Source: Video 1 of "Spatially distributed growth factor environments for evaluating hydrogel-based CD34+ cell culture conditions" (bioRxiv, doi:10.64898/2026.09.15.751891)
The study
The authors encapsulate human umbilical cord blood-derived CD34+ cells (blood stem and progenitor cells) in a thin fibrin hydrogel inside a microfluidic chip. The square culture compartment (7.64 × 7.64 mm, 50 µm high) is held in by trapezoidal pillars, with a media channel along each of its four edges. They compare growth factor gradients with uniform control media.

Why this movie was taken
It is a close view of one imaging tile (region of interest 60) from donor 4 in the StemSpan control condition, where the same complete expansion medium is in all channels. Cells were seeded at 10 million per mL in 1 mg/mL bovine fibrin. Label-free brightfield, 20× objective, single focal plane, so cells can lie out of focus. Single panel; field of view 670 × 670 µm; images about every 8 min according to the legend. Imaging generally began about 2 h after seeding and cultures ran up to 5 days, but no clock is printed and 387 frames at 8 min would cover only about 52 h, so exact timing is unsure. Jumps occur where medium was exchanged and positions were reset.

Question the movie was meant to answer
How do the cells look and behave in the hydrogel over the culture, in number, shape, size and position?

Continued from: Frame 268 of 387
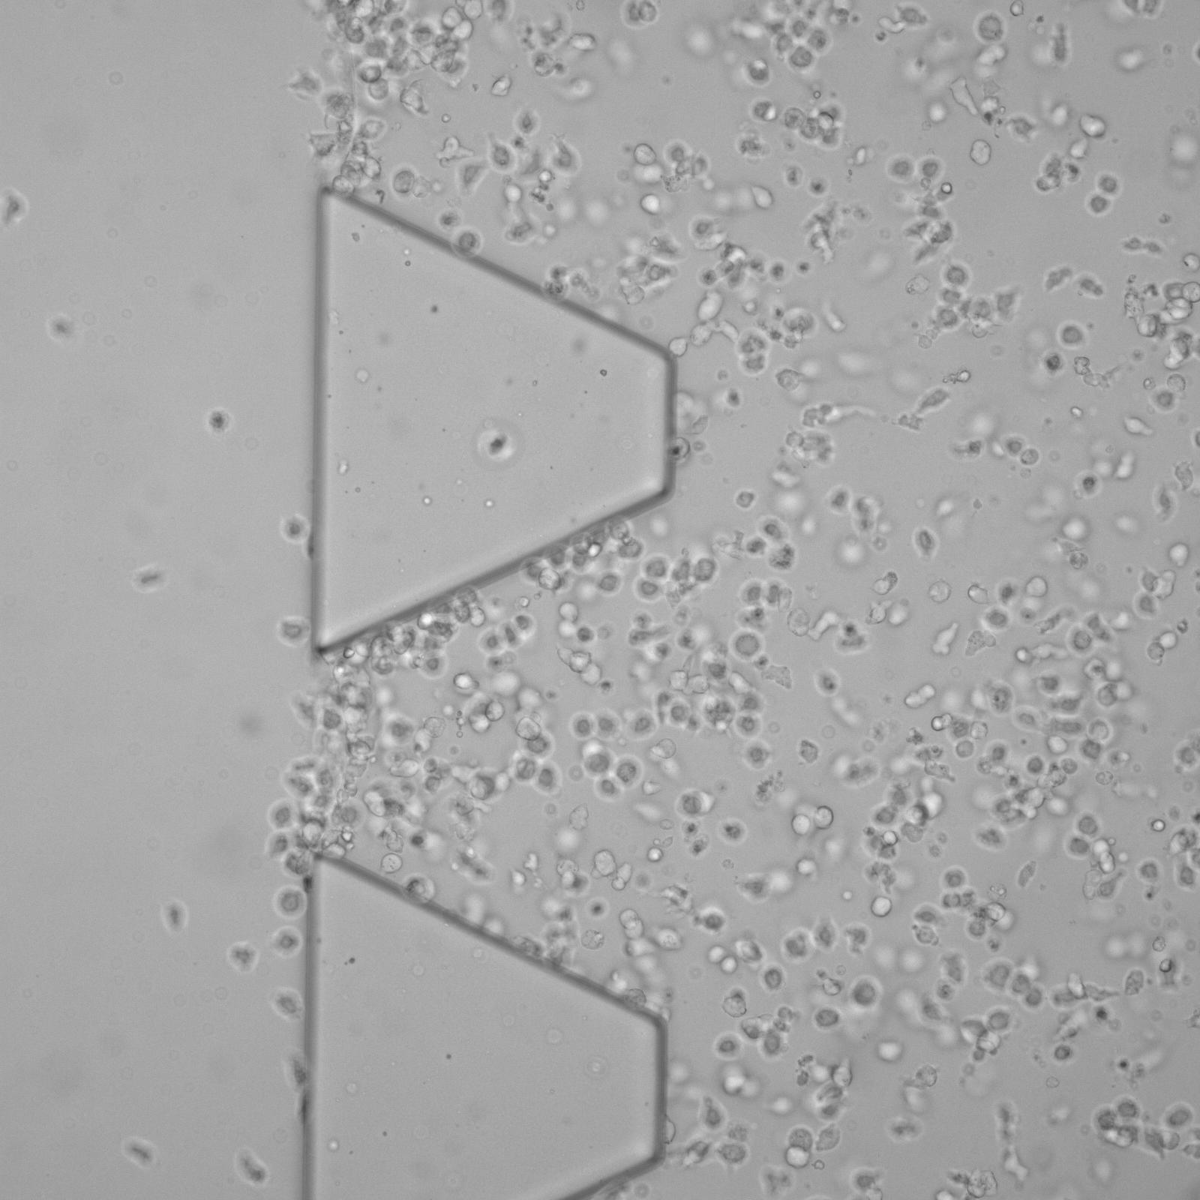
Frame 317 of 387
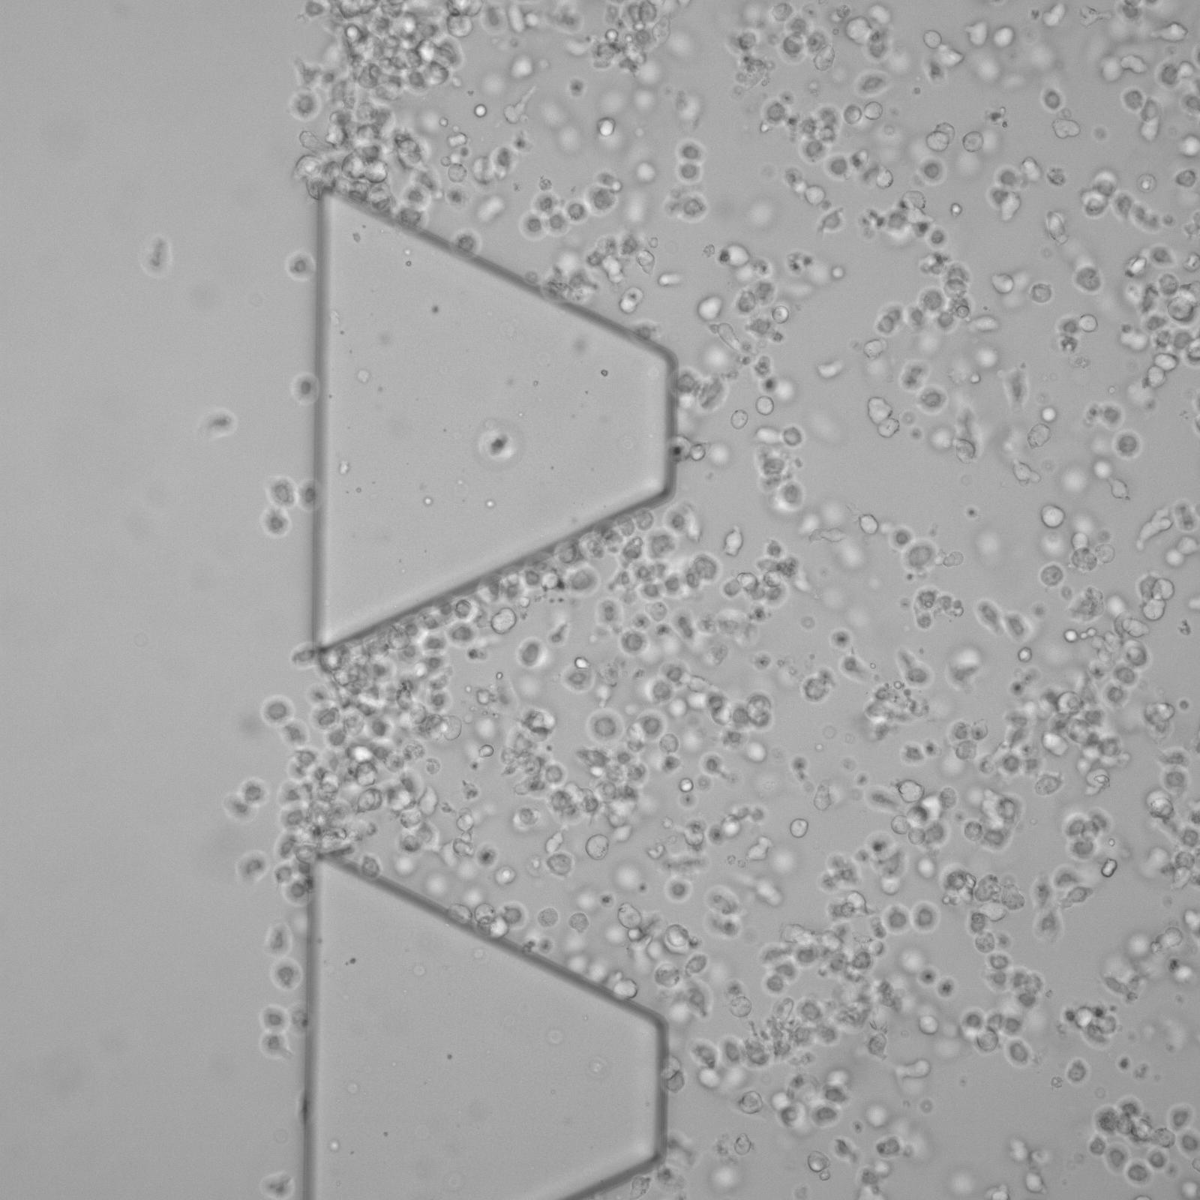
The progenitors pack the gel's outer rim several cells deep and keep leaking out in bouts. In the gap above the upper pillar, a loose edge population becomes a dense pile over these 49 frames, about 15 h. Between the pillars, the outer fringe thins by frame 276, returns around 293 and bulges round the lower pillar's corner by 309. Cells in the channel fall to a few near 284, then recover. Leavers may drift away or crawl back, so my preference for flushing at medium exchanges was too strong.

At frame 317 most escaped cells hug the pillars' channel-facing walls, several in touching pairs, suggesting weak adhesion or shelter there; pairs need not be sisters.

Crowding at the edge probably combines outward migration with local division, since about 15 h is long enough for many progenitors to divide. Better access to nutrients is one possible lure. Round cells also extend along most of the upper pillar's lower wall. Deep in the gel, the colony off the lower pillar seems to grow from about six to eight cells, whereas groups between the pillars rearrange beyond tracing.

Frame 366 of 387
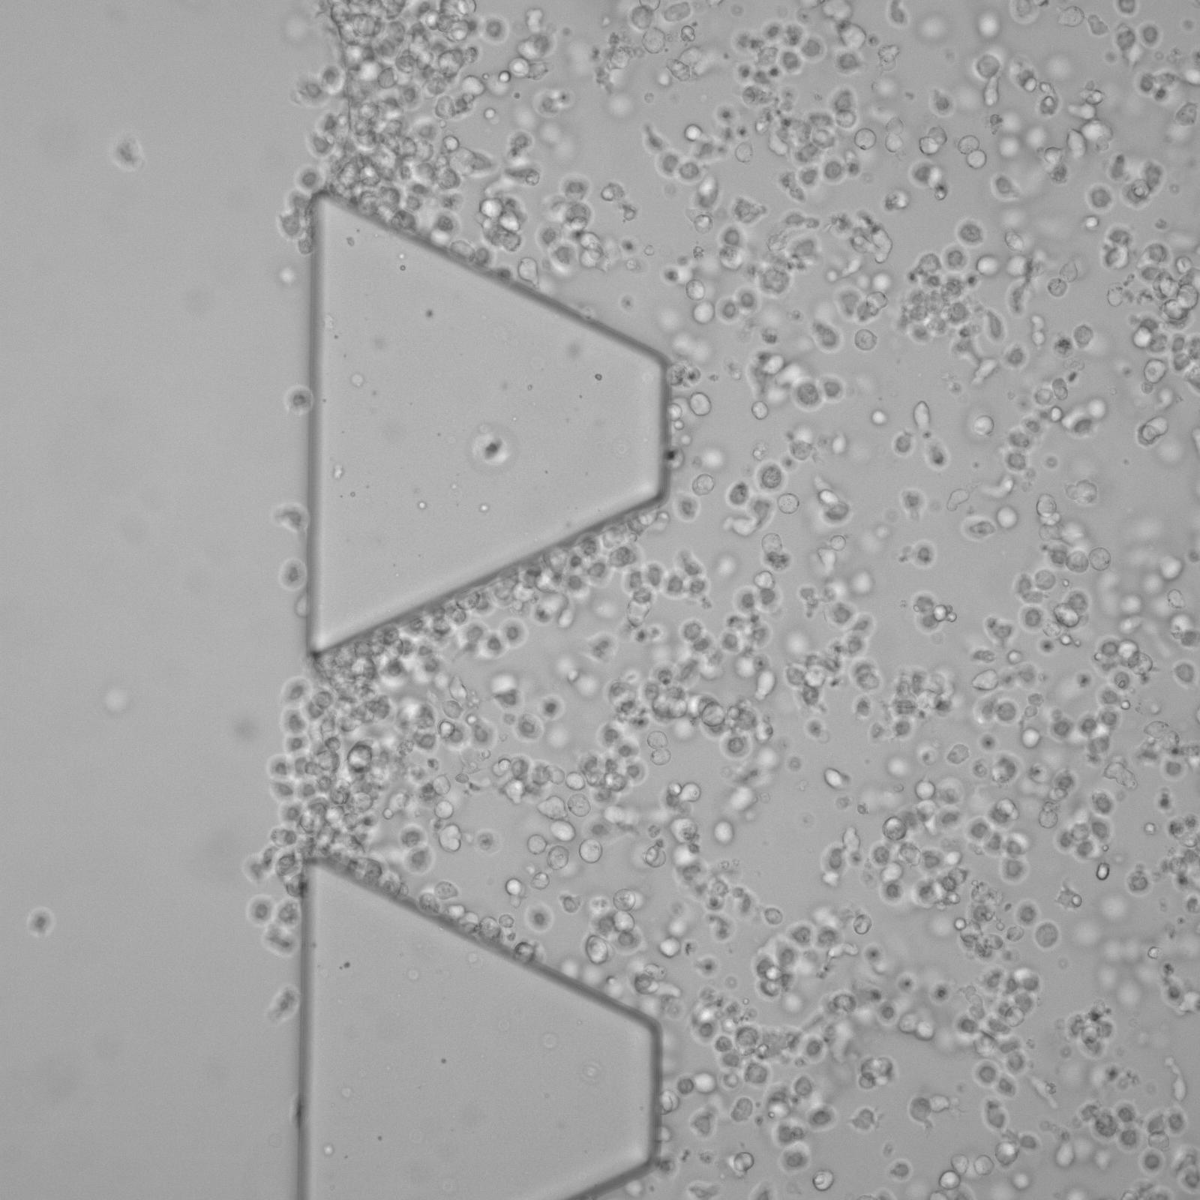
The progenitors now hold a lasting crowd at the gel's rim. Over 49 frames, about 14 h, both edge gaps stay packed several cells deep, whereas earlier crowds cleared and re-formed, so arrivals and local divisions probably keep pace with losses. Identical medium in every channel does not explain the bias toward the edge. Better nutrient access, trapping at the rim or random crawling all remain possible.

Escape still comes in bouts. Around frame 350 a string of cells stretches into the channel from the lower pillar's corner, but most are gone by 358, eight frames or about 2.4 h later. Few remain at 366, and the lower pillar's channel-facing wall is largely bare, so any attachment there is weak or brief. Drift and crawling could both remove them.

Inside, round cells now also line much of the lower pillar's gel-side wall, and a compact cluster of small round cells or bodies has formed beyond the upper pillar's tip. This could be a clonal colony, or cells mixed with apoptotic fragments. No mitosis is resolved.

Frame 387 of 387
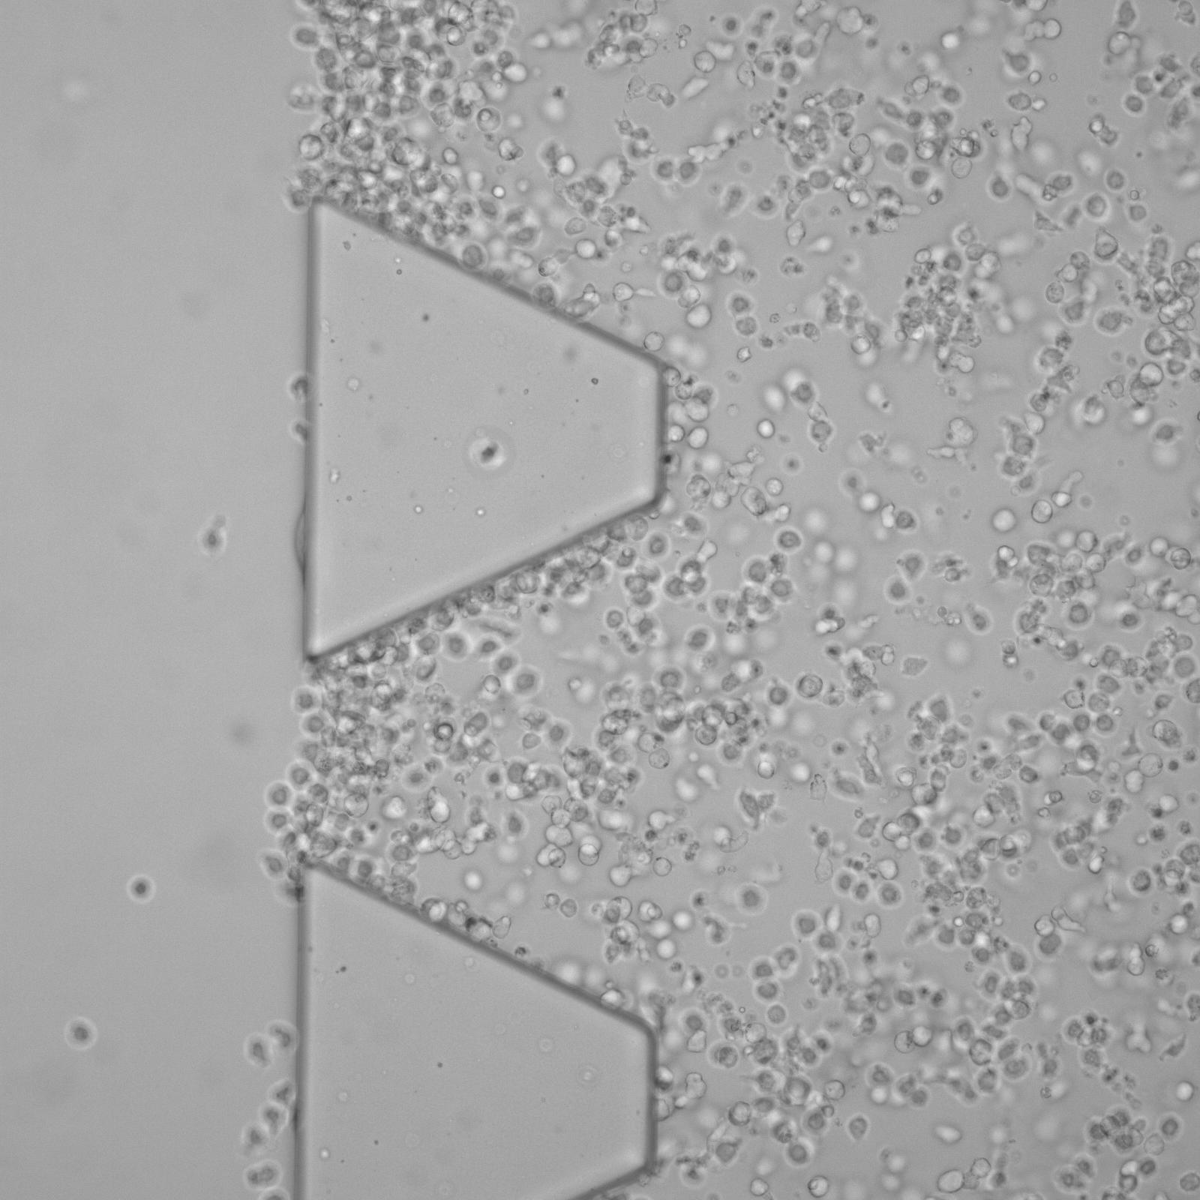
The progenitors end the movie far denser than they began, still crawling and leaking out of a crowded rim. Over these 21 frames, about 6 h, both edge gaps stay packed, so gains there still roughly balance losses. Leavers again come and go along the lower pillar's channel-facing wall: a small group sits off it at frame 377, has thinned by 380, and about seven cells line it at 387. Loose, repeated attachment fits better than steady washout.

Beyond the upper pillar's tip, the compact cluster keeps its site but becomes broader, with more intact round cells around it. That favours a living colony over mostly debris, though arrivals could contribute and no mitosis is resolved. A group of round cells between the pillars also persists, while those along the lower pillar's gel-side wall thin out, so wall gathering is reversible.

On the upper pillar's channel-facing wall, a thin, lens-shaped body glides steadily from near the upper corner toward the lower one, about 130 µm from frame 375 to 387, or roughly 0.6 µm/min. Flattened against the wall yet moving smoothly, it is probably a spread, adherent cell, unlike the loosely attached round ones. It could be a progenitor turned adherent, for example toward a macrophage, but its identity is unknown.

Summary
Cord blood progenitors divide, crawl and sometimes die in a fibrin mesh that slows them without sealing them in. The legend says 8 min per frame, but the companion StemSpan video of this donor carries a clock stepping 16–19 min, with pauses of about 5 h and 3 h that match the jumps at frames 97 and 250. Times below follow that clock, so the movie spans nearly 5 days. In the first 6 h (frames 1–24), sparse cells switch between round and tailed shapes, probably amoeboid crawling, and about ten round cells split within one frame. Some daughters separate; other pairs stay joined for many hours. At about 12 and 20 h (frames 47–48 and 78), both daughters of a division break into tiny bodies about 2 h after birth, probably apoptosis; other debris is present from the start and lingers. From about 16 h irregular cells appear in the channel, one looping out and back, and by 30 h cells line the gel's edge. At about 36–38 h a band of particles sweeps inward, evidence of slow flow through the gel. Between about 45 and 75 h the population thickens and small groups grow by division in place. The outer fringe vanishes at about 77 h, then rebuilds within 4 h. Later, cells pack the rim several deep and escape in bouts.

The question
The movie answers this partly. Number clearly rises, about fourfold in objects detected deep in the gel (frames 1, 97, 264, 387), although focus and overlap prevent an exact growth rate. Shape stays mixed: round, pear-shaped, tailed and irregular cells throughout. Most round cells look roughly 10–15 µm across, with larger ones before division; the authors' segmentation reports a modest fall in mean diameter for this donor, which this tile cannot confirm. Position changes most: scattered single cells become groups, wall-lining rows and a dense rim, with some cells in the channel. Cell identity and depth cannot be resolved, and one tile from one donor cannot represent the whole culture.

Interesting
1. Progenitors crowd the rim although every channel carries the same medium. Nutrient or oxygen gradients, dense fibrin, slow flow or faster local division could cause this. The crowding is certain, the cause is not. Track nuclei in 3D, map flow with beads, oxygen and fibrin density, and compare division rates at rim and centre.

2. Neighbours differ sharply in cycling. A pair apparently born at frame 17 holds its site undivided for more than 60 h, while beside it two probable sisters divide in step after about 13 h (frames 177–222). This could reflect inherited fate or quiescence. I am confident of the later divisions, less so that the old pair was never replaced. Test with a FUCCI reporter, lineage labels and fibrin of different stiffness.

3. Twice, both sisters died together soon after mitosis, suggesting inherited damage or a fate set in the mother; debris then lingered, perhaps from too few phagocytes. Two cases are few, and no death marker was used. Test with a caspase reporter and a DNA damage marker from mother to daughters, then add macrophages and measure clearance.

